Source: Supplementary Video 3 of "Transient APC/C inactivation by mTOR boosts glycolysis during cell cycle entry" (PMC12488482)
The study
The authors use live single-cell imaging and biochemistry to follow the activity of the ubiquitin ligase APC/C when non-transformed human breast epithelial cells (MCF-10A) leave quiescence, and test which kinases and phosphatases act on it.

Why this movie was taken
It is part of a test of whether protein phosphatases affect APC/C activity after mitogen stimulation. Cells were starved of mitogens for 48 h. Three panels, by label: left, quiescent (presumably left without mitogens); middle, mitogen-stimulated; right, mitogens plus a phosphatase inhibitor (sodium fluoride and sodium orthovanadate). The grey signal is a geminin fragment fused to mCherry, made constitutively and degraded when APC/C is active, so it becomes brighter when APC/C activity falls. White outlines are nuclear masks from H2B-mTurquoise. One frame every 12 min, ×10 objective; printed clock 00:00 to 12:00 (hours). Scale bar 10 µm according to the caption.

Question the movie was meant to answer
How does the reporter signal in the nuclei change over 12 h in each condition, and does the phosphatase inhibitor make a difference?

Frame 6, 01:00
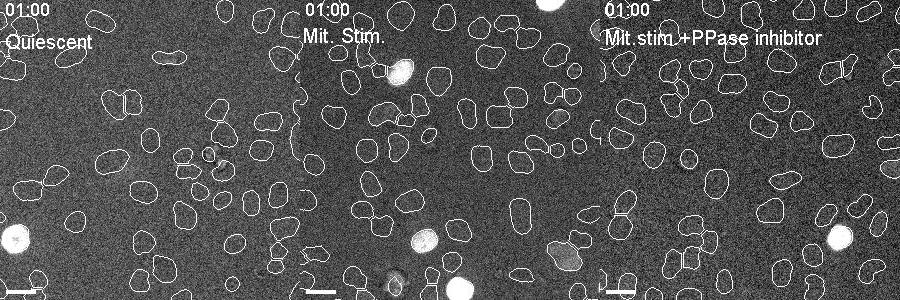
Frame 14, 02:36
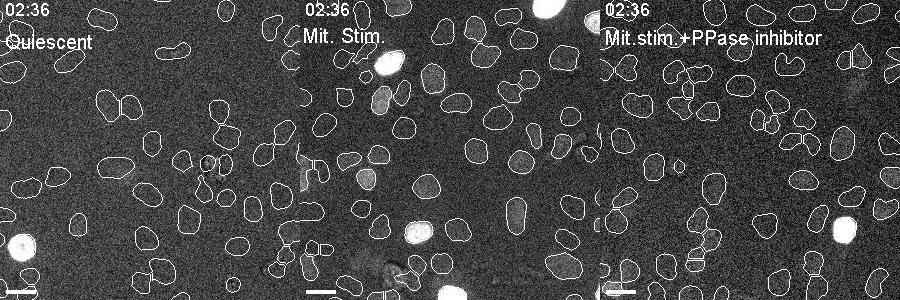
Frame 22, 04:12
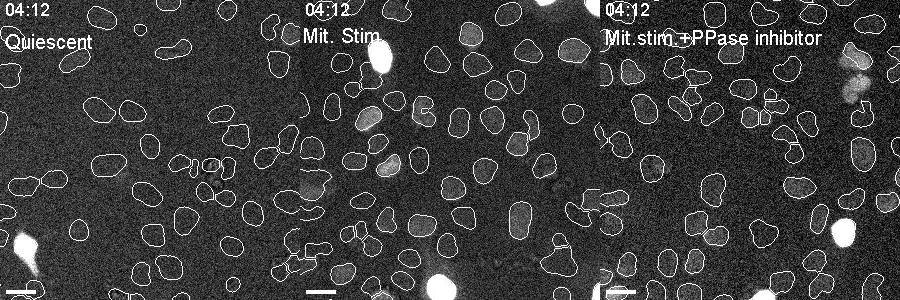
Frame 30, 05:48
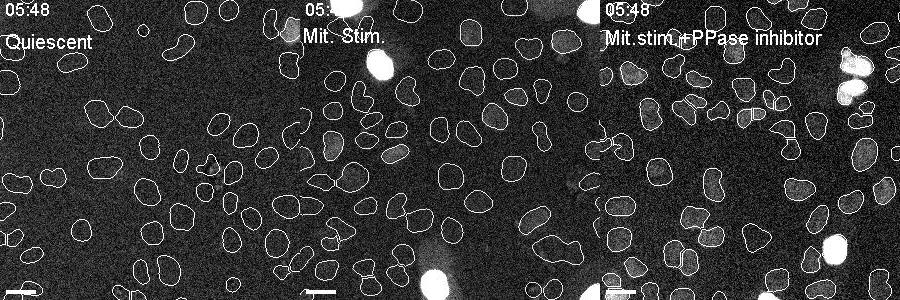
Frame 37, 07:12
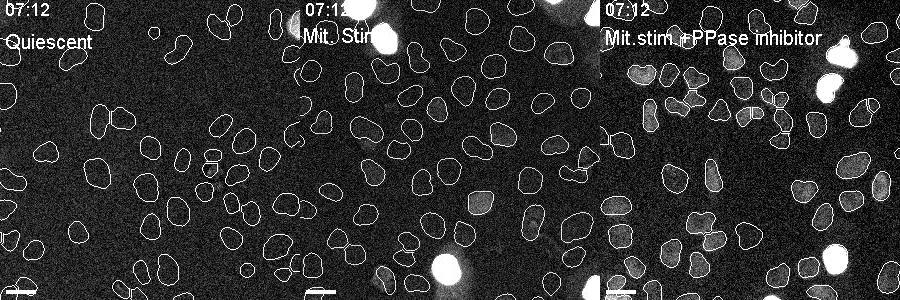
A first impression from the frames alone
One bright cell destroys its reporter without dividing while its neighbours are gaining reporter. Seen: the nucleus is bright until about 03:00, clearly dimmer by 03:24 and faint by 04:12 to 04:48, as one intact nucleus with no rounding or division. This happens exactly when the stimulated population is at its early reporter peak. Because it starts near display saturation, the true fall is probably larger than it looks. Inference: APC/C may be reactivated in a G2 cell that then leaves the cycle with doubled DNA (known from other work for stressed or p21-high cells). The opposite direction in the same medium suggests that the response to mitogens depends on cell-cycle position. Focus change or early death is less likely, since the outline persists.

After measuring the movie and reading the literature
A bright nucleus loses its reporter without dividing
About three hours after growth factors were returned, one cell that had been bright from the start lost its APC/C reporter over roughly an hour and a half without dividing, close to the time when the rest of the population stopped gaining reporter and began to lose it.

What is missing comes first. The movie carries no DNA content, H2B intensity, CDK2 reading or APC/C-insensitive reporter, so a G2 exit cannot be shown here, and only two bright quiescent cells exist for comparison.

The event itself is real. One nucleus in the mitogen panel, bright at time zero, holds or slightly gains reporter until 02:36 and then loses it: 178 at frame 14, 27 at frame 22, near zero by frame 27. The 85-to-15% fall takes 84 min. It remains one intact outline to at least 07:48. Its edge does not blur and the interior dims evenly, while other bright nuclei in the panel stay bright.

Division looks different. In 3 of 3 divisions of initially bright cells, signal collapses within one 12-min frame and two small nuclei appear. The target takes about seven frames and yields none. As the reporter is made constitutively, APC/C reactivation in interphase is the reasonable inference.

Counting all 11 nuclei bright at frame 1 in two movies, 4 fade undivided: 2 of 6 in mitogens, 2 of 2 with rapamycin, 0 of 1 with phosphatase inhibitor, 0 of 2 quiescent. The fades begin from 3.0 to 9.4 h and one stops short of background. Several results cut against a rule that bright cells fall: some mitogen nuclei stay bright and two half-bright T129A nuclei rise. Nothing here shows that mitogens cause the fade.

The 'opposite direction' is also short-lived. The population median is flat by about 03:00 and declining from about 04:00, near the delayed phosphatase-dependent reactivation that the paper describes. Nuclei that start dark may saturate and then fall undivided too (T129D). So the target may be an S/G2 cell leaving the cycle or an ordinary pulse that began early.

The nearest known result is in the same cell line: up to 15% of S/G2 MCF-10A cells reactivate APC/C without mitosis after mitogen signalling is lost (PMC10338338). Damaged RPE1 cells show the same slow-versus-fast contrast (PMC12316910). The source figures I opened show no trace that starts high and falls like this. What remains new is the timing after mitogens return, in two of six cells.

Verdict: observation confirmed; APC/C reactivation likely; G2 exit plausible but untested; a mitogen-driven, cycle-position-dependent response not supported.

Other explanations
1. Ordinary pulse and phosphatase-dependent reactivation in a cell that simply began high (about 30%; shares the mechanism but not G2). For: the fall at 3.0-4.4 h is close to the population turnover and to the paper's reactivation at about 4 h; the one phosphatase-inhibitor bright nucleus did not fall (n=1). Against: bright before stimulation; Video 2 fades begin at about 4.8, 4.8 and 9.4 h.
2. Delayed exit caused by the earlier starvation, unrelated to re-stimulation (about 30%, a subtype of S/G2 exit). For: the MCF-10A exit clock has a median of about 15 h with mitosis blocked. Against: 48 h is long, so late S entry is needed; 0 of 2 quiescent cells did it.
3. Exit set off by mitogen return (about 7%). For: 4 of 4 fades are in mitogen-treated panels. Against: 0 of 2 is too small a comparison; scattered onsets.
4. Missed division (under 3%): against, single outline and 7-frame decay versus one frame in 3 of 3 divisions.
5. Defocus, bleaching or display scaling (under 3%): against, constant edge radius and other nuclei that stay bright.
6. Sick cell or loss of protein synthesis (about 8%): untested. Against: normal outline and movement for more than 3 h afterwards.

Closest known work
Nearest: PMC10338338 (opened in part): MCF-10A, APC/C sensor, H2B-mTurquoise. Same: S/G2 cells reactivate APC/C without mitosis, up to 15%, ending 4N and G0-like. Differs: mitogen signalling is lost there; here the fall is seen 3 h after mitogens return following 48 h starvation, and ploidy is unknown. What is left as new is only that timing, in 2 of 6 bright cells in mitogens.
PMC12316910 (opened in part): damaged G2 RPE1 cells; slow APC/C-dependent loss without division. Same kinetic contrast; differs in the cause (deliberate DNA damage).
PMC5418196 and PMC5007458 (abstracts only): G2 exit after damage.
PMC12488482 (source, opened in part): reactivation with matching timing in cells that began dark.

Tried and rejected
Automatic outline tracking lost the target; replaced by hand-placed positions. A first population measurement failed in the mitogen panel; a lower threshold made it usable to about 9 h. Wrong start coordinates for other bright nuclei were corrected in a check. The top-edge mitogen nucleus looked like a fade in the track but in fact leaves the image still clipped, so it is not counted. The Video 2 top-right nucleus, bright for 11 h, proved to divide. Re-accumulation of reporter by the target is not judged: its identity is unsure after about frame 45. The inference that mTORC1 is not needed was dropped as a claim: it rests on 2 rapamycin nuclei, one with incomplete loss.

